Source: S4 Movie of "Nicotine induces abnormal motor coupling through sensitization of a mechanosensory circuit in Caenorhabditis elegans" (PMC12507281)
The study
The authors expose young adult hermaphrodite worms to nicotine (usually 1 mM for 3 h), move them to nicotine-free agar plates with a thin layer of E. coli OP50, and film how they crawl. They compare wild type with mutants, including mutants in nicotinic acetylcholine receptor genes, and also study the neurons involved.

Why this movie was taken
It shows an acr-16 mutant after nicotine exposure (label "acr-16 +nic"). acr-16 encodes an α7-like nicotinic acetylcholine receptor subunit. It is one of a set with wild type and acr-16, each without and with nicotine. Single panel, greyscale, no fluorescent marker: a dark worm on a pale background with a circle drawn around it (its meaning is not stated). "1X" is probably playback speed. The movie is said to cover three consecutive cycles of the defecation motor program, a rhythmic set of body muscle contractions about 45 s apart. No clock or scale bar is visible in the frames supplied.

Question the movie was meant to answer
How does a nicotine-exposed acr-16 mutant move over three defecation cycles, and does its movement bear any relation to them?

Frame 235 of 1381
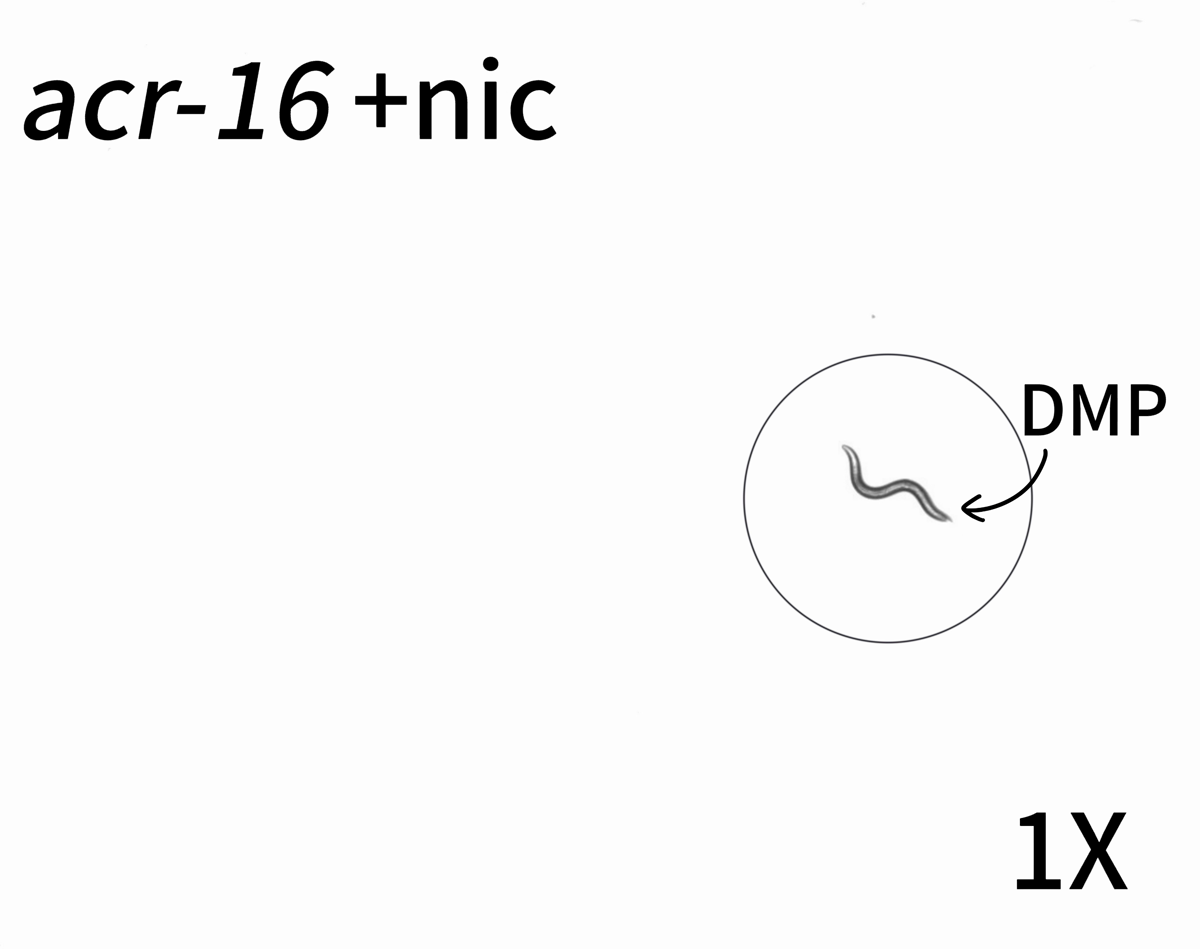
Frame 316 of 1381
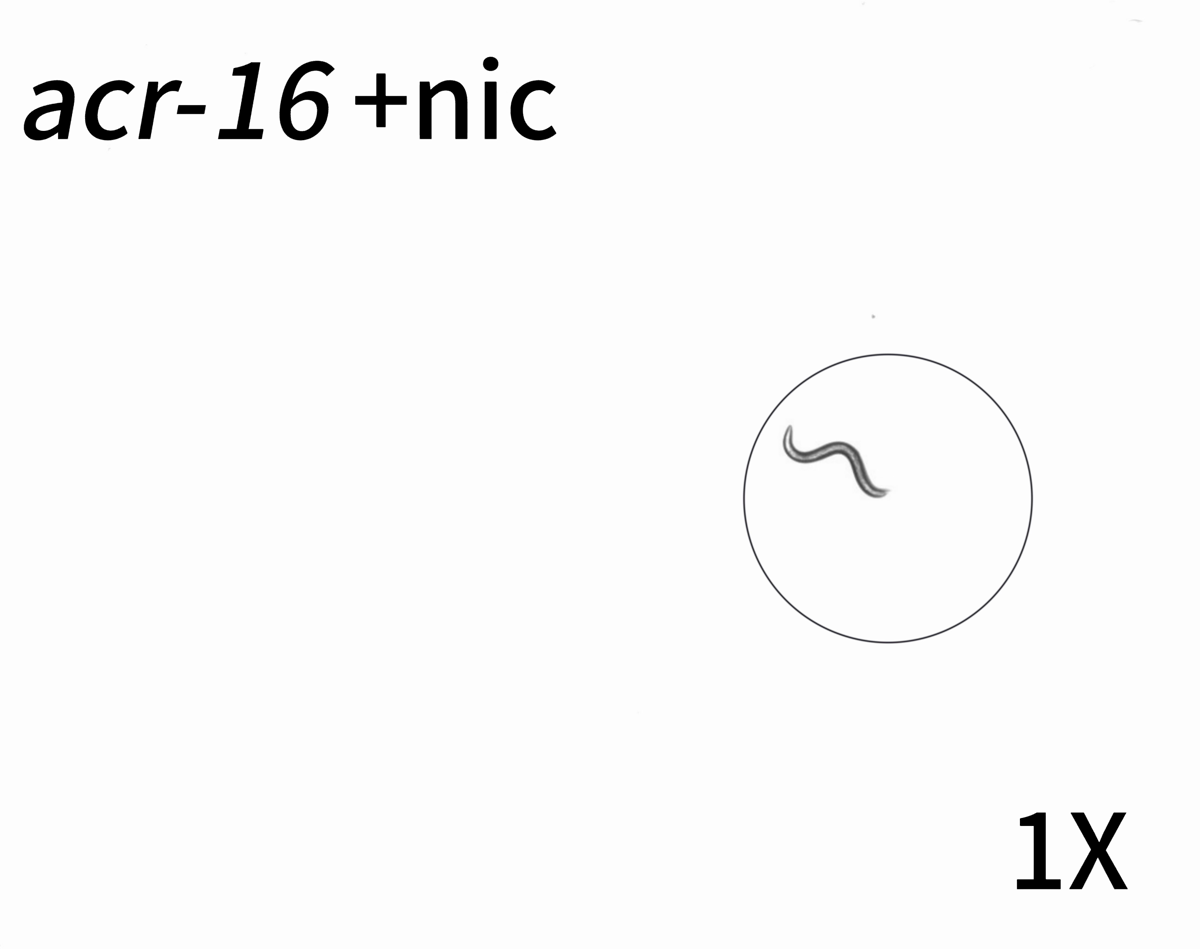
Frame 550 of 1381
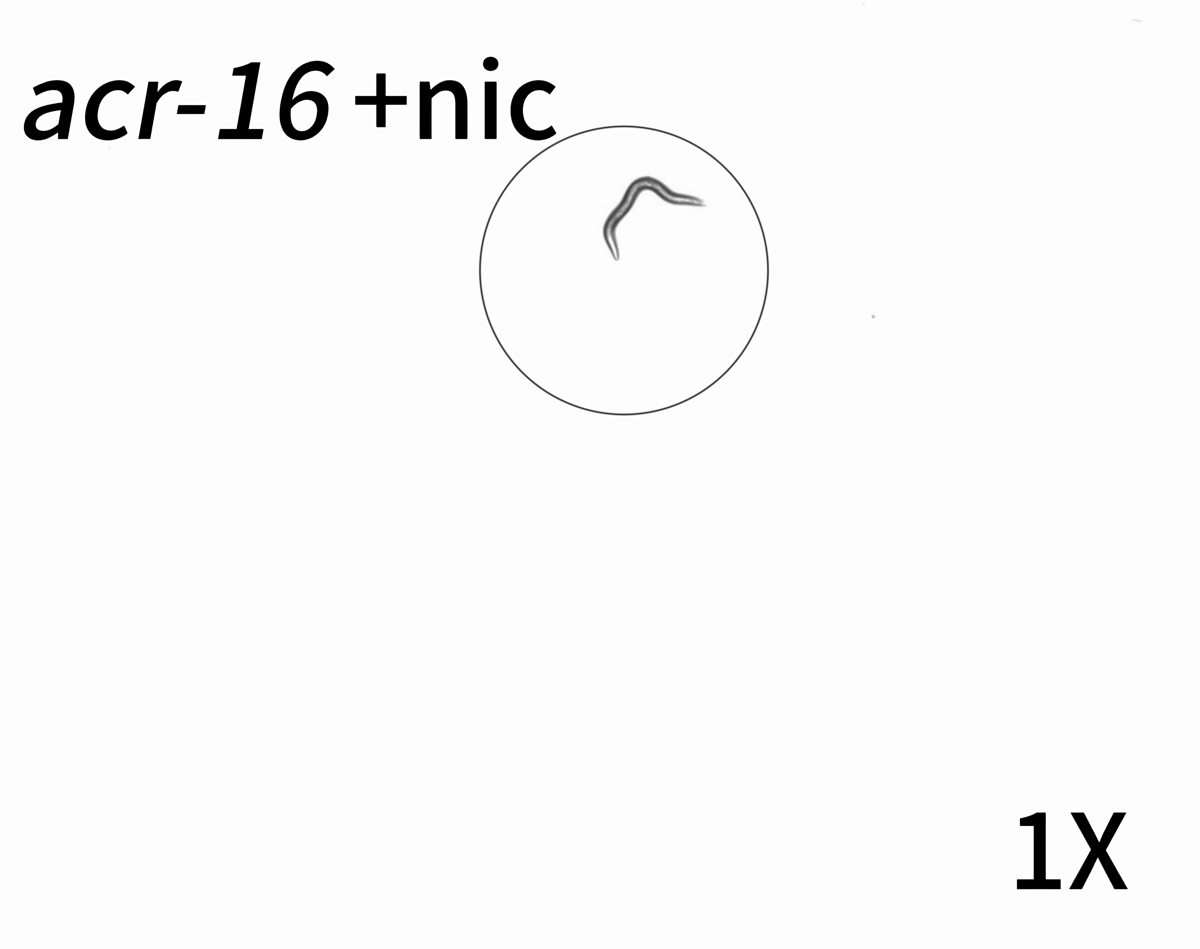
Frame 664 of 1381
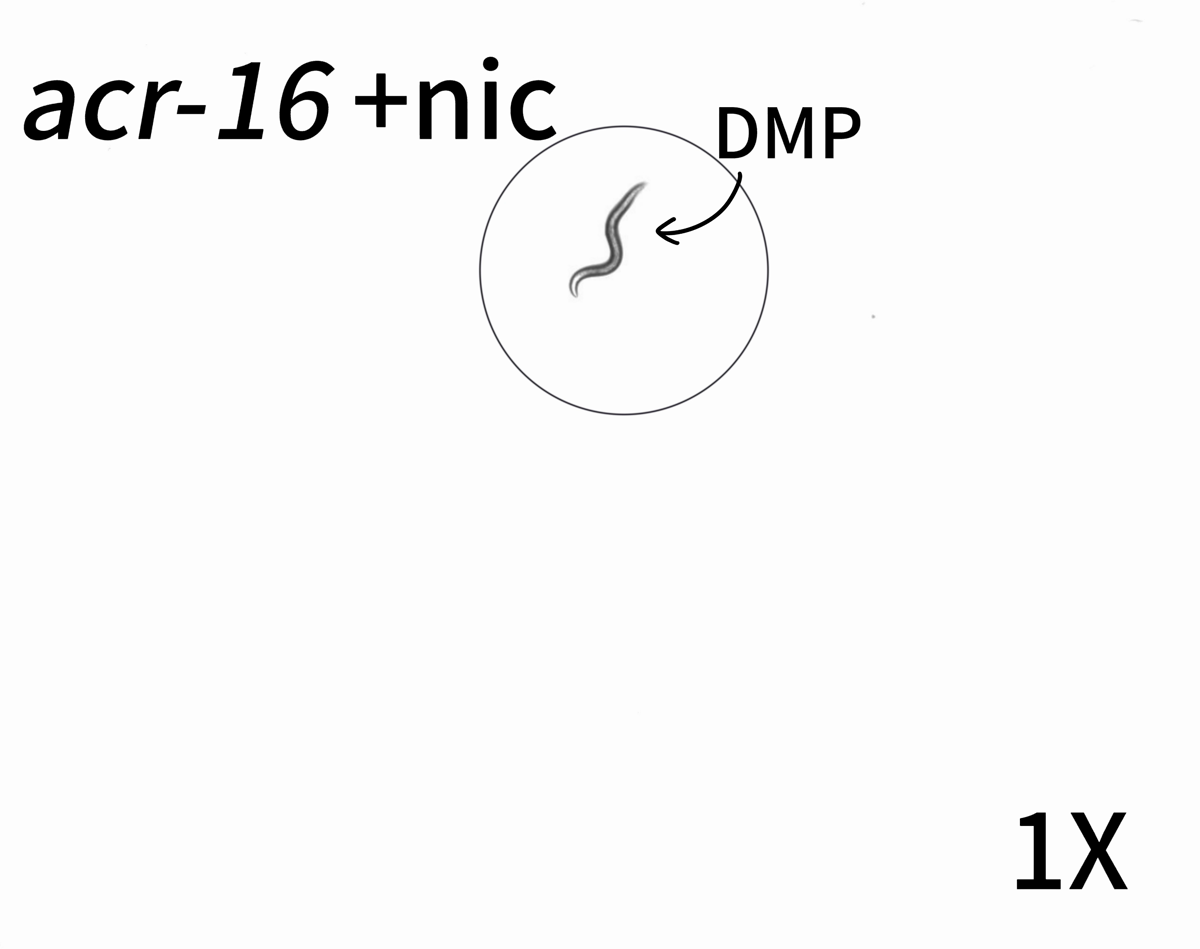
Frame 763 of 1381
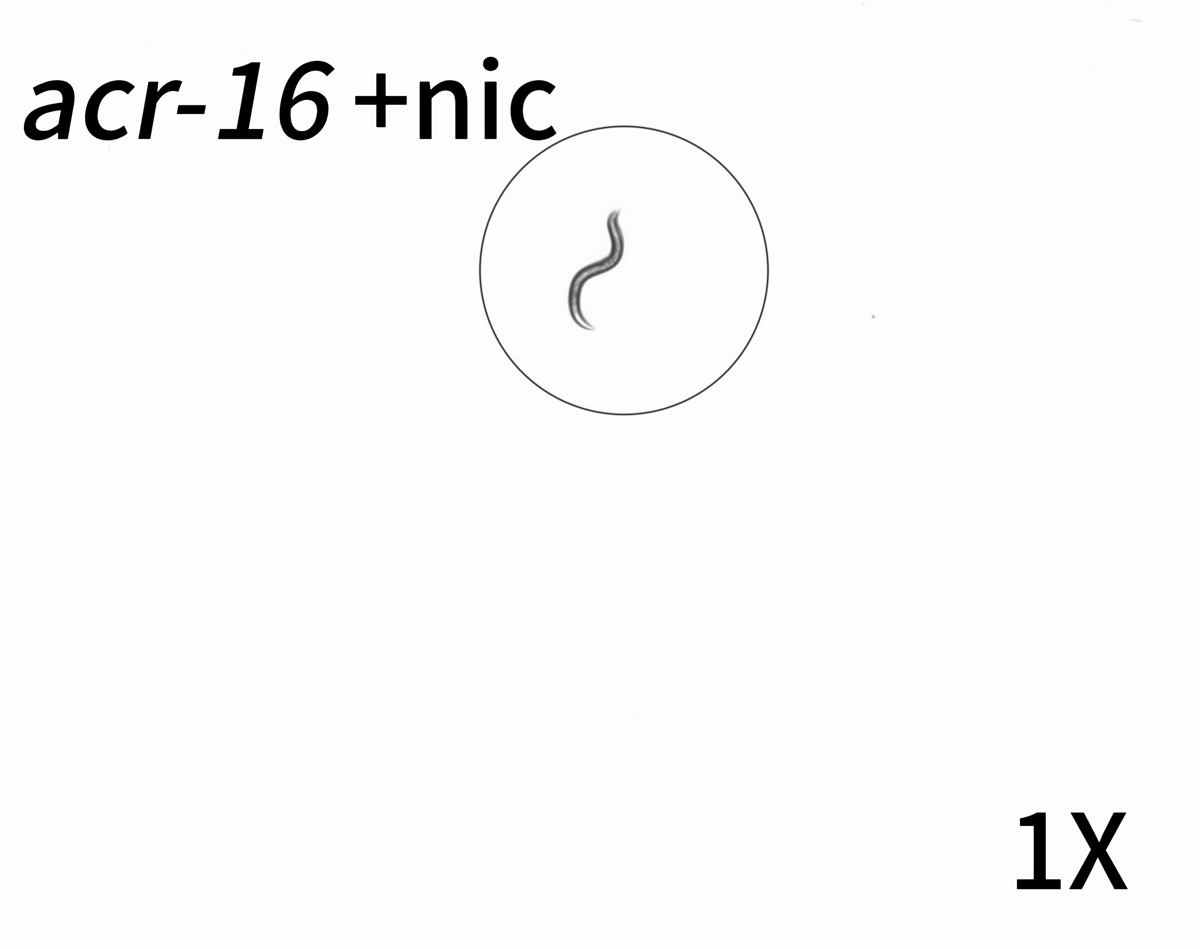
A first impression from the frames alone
No DMP-linked reversal after nicotine when ACR-16 is missing. Seen: the mutant contracts its posterior body at all three DMPs and then resumes headfirst crawling, with no sustained backing in any real-time window. From the notes on the companion movie: nicotine-exposed wild type switched from forward to backward crawling after all three DMPs. Inference: nicotine may open a gate from the defecation program to the backward circuit, and that gate needs ACR-16 in backward command neurons, A-type motor neurons, muscle or a neuron that senses the contraction. Known: untreated worms back up in only about half of cycles (PMC4657007), so three forward cycles in one worm could be chance. The wild-type contrast, not this movie alone, makes it interesting.

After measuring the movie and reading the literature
Worms lacking one nicotine receptor don't back up
One nicotine-treated worm missing the ACR-16 receptor kept moving forward after 3 of 3 defecation contractions, whereas one nicotine-treated normal worm backed up after 3 of 3; this is the paper's own stated and plotted result.

The worm in S4 Movie lacks ACR-16, a nicotinic receptor subunit, and has been exposed to nicotine. The first reader claimed that it contracts its tail region at three defecation cycles but never backs up afterwards, unlike nicotine-exposed wild type, and suggested that ACR-16 gates a path from the defecation rhythm to the backward circuit. One animal cannot test a gene's role; rescue, calcium and population counts are needed, and those come only from the paper.

The observation holds: 0 reversals after 3 of 3 labelled contractions. In the three real-time insets, velocity along the body axis after the label stayed forward or near zero (medians +0.70, +0.34, +0.23 px/frame; net forward 106, 73, 41 px). Tail shortening is visible. The same code found reversals in 3 of 3 nicotine-exposed wild-type windows, and none sustained in 3 of 3 for either untreated genotype.

Three measurements temper this. The mutant made one brief reversal during fast playback, roughly 200 real-time frames before the second label, so it is able to back up. It slowed in cycle 2 and almost stopped around cycle 3. Its body shortened 5-7%, less than the 9-12% in wild type plus nicotine. No reversal followed a labelled window in the fast stretches.

Chance alone would give three forward cycles about half the time if uncoupled worms reverse at 20% of contractions, or one time in eight at the 50% reported in PMC4657007. The reader's caution was right.

The paper supplies what the movie cannot. It cites this movie for the statement that acr-16 mutants completely lost nicotine-enhanced coupling. Fig 2D plots it; Fig 2F shows rescue from AVA/AVE but not from muscle, A-type motor neurons or AVB/PVC. Fig 3 shows AVA calcium responses to the contraction in about 20% of cycles in the mutant with nicotine, against 100% in wild type and rescue. Fig 4 shows that nicotine raises AVA's acetylcholine current in wild type but not in the mutant. S4 Fig shows that the general nicotine increase in reversals is lost too. One limit: unc-29, unc-38 and unc-63 mutants also fail to show the nicotine rise, which the authors attribute to poor movement, so ACR-16 is required but not shown to act alone.

Verdict: observation confirmed in one animal, interpretation supported by the paper's data. It is the movie's intended message and a headline result of the source paper. Nothing in the claim is new. Slowing without backing is the only residue, and Fig 1E already shows a similar dip in untreated wild type.

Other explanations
1. Chance in one worm: for this movie alone quite possible, since uncoupled animals reverse at about 20% of DMPs (0.8^3=0.51) or about 50% in PMC4657007 (0.125). As the reason for the genotype difference it is contradicted by Fig 2D and 2F (n>=10). Under 3%. 2. The mutant failed to contract: against, tail shortening is visible at all three labels; for, shortening is weaker than in N2 +nic (5-7 against 9-12%), although reversal itself bends the body. About 3%. 3. A general loss of nicotine-evoked reversals, not one specific to DMP: partly true and reported (S4 Fig). Compatible with the main explanation, since nicotine reversals in wild type follow the DMP rhythm. 4. Late reversal hidden in the 10X stretches: tested. The only backward steps in the mutant's four 10X stretches precede the second label by about 200 frames; none follows a labelled window. The same tracker did find backward steps in three of four N2 +nic stretches. Under 2%. 5. Muscle weakness: against, muscle rescue fails (Fig 2F) and the mutant crawls. Under 3%.

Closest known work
PMC12507281 (source, opened): the same finding, with population counts, rescue and AVA calcium; nothing in the reader's claim is left as new. PMC4657007 (opened, passages): untreated worms back up between the posterior and anterior contractions in half of DMP cycles, also reports a small backward peak 8 s before the contraction, and tests AVA/AVE vesicle release; no nicotine or acr-16 result seen in the passages read. Other hits were read only as abstracts and none reports acr-16 control of DMP reversals.

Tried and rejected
One script returned nothing; one tracker locked on to the ring or label; a skeleton-endpoint axis swapped head and tail and gave false sign flips, replaced by a continuous principal axis. A late reversal hidden in the 10X stretches was looked for and not found after any labelled DMP; one brief reversal before cycle 2 was found. My earlier sentence that backing occurs only in wild type plus nicotine is narrowed to the real-time windows after a label. Times are in frames: no clock is shown and the playback rate was not established.

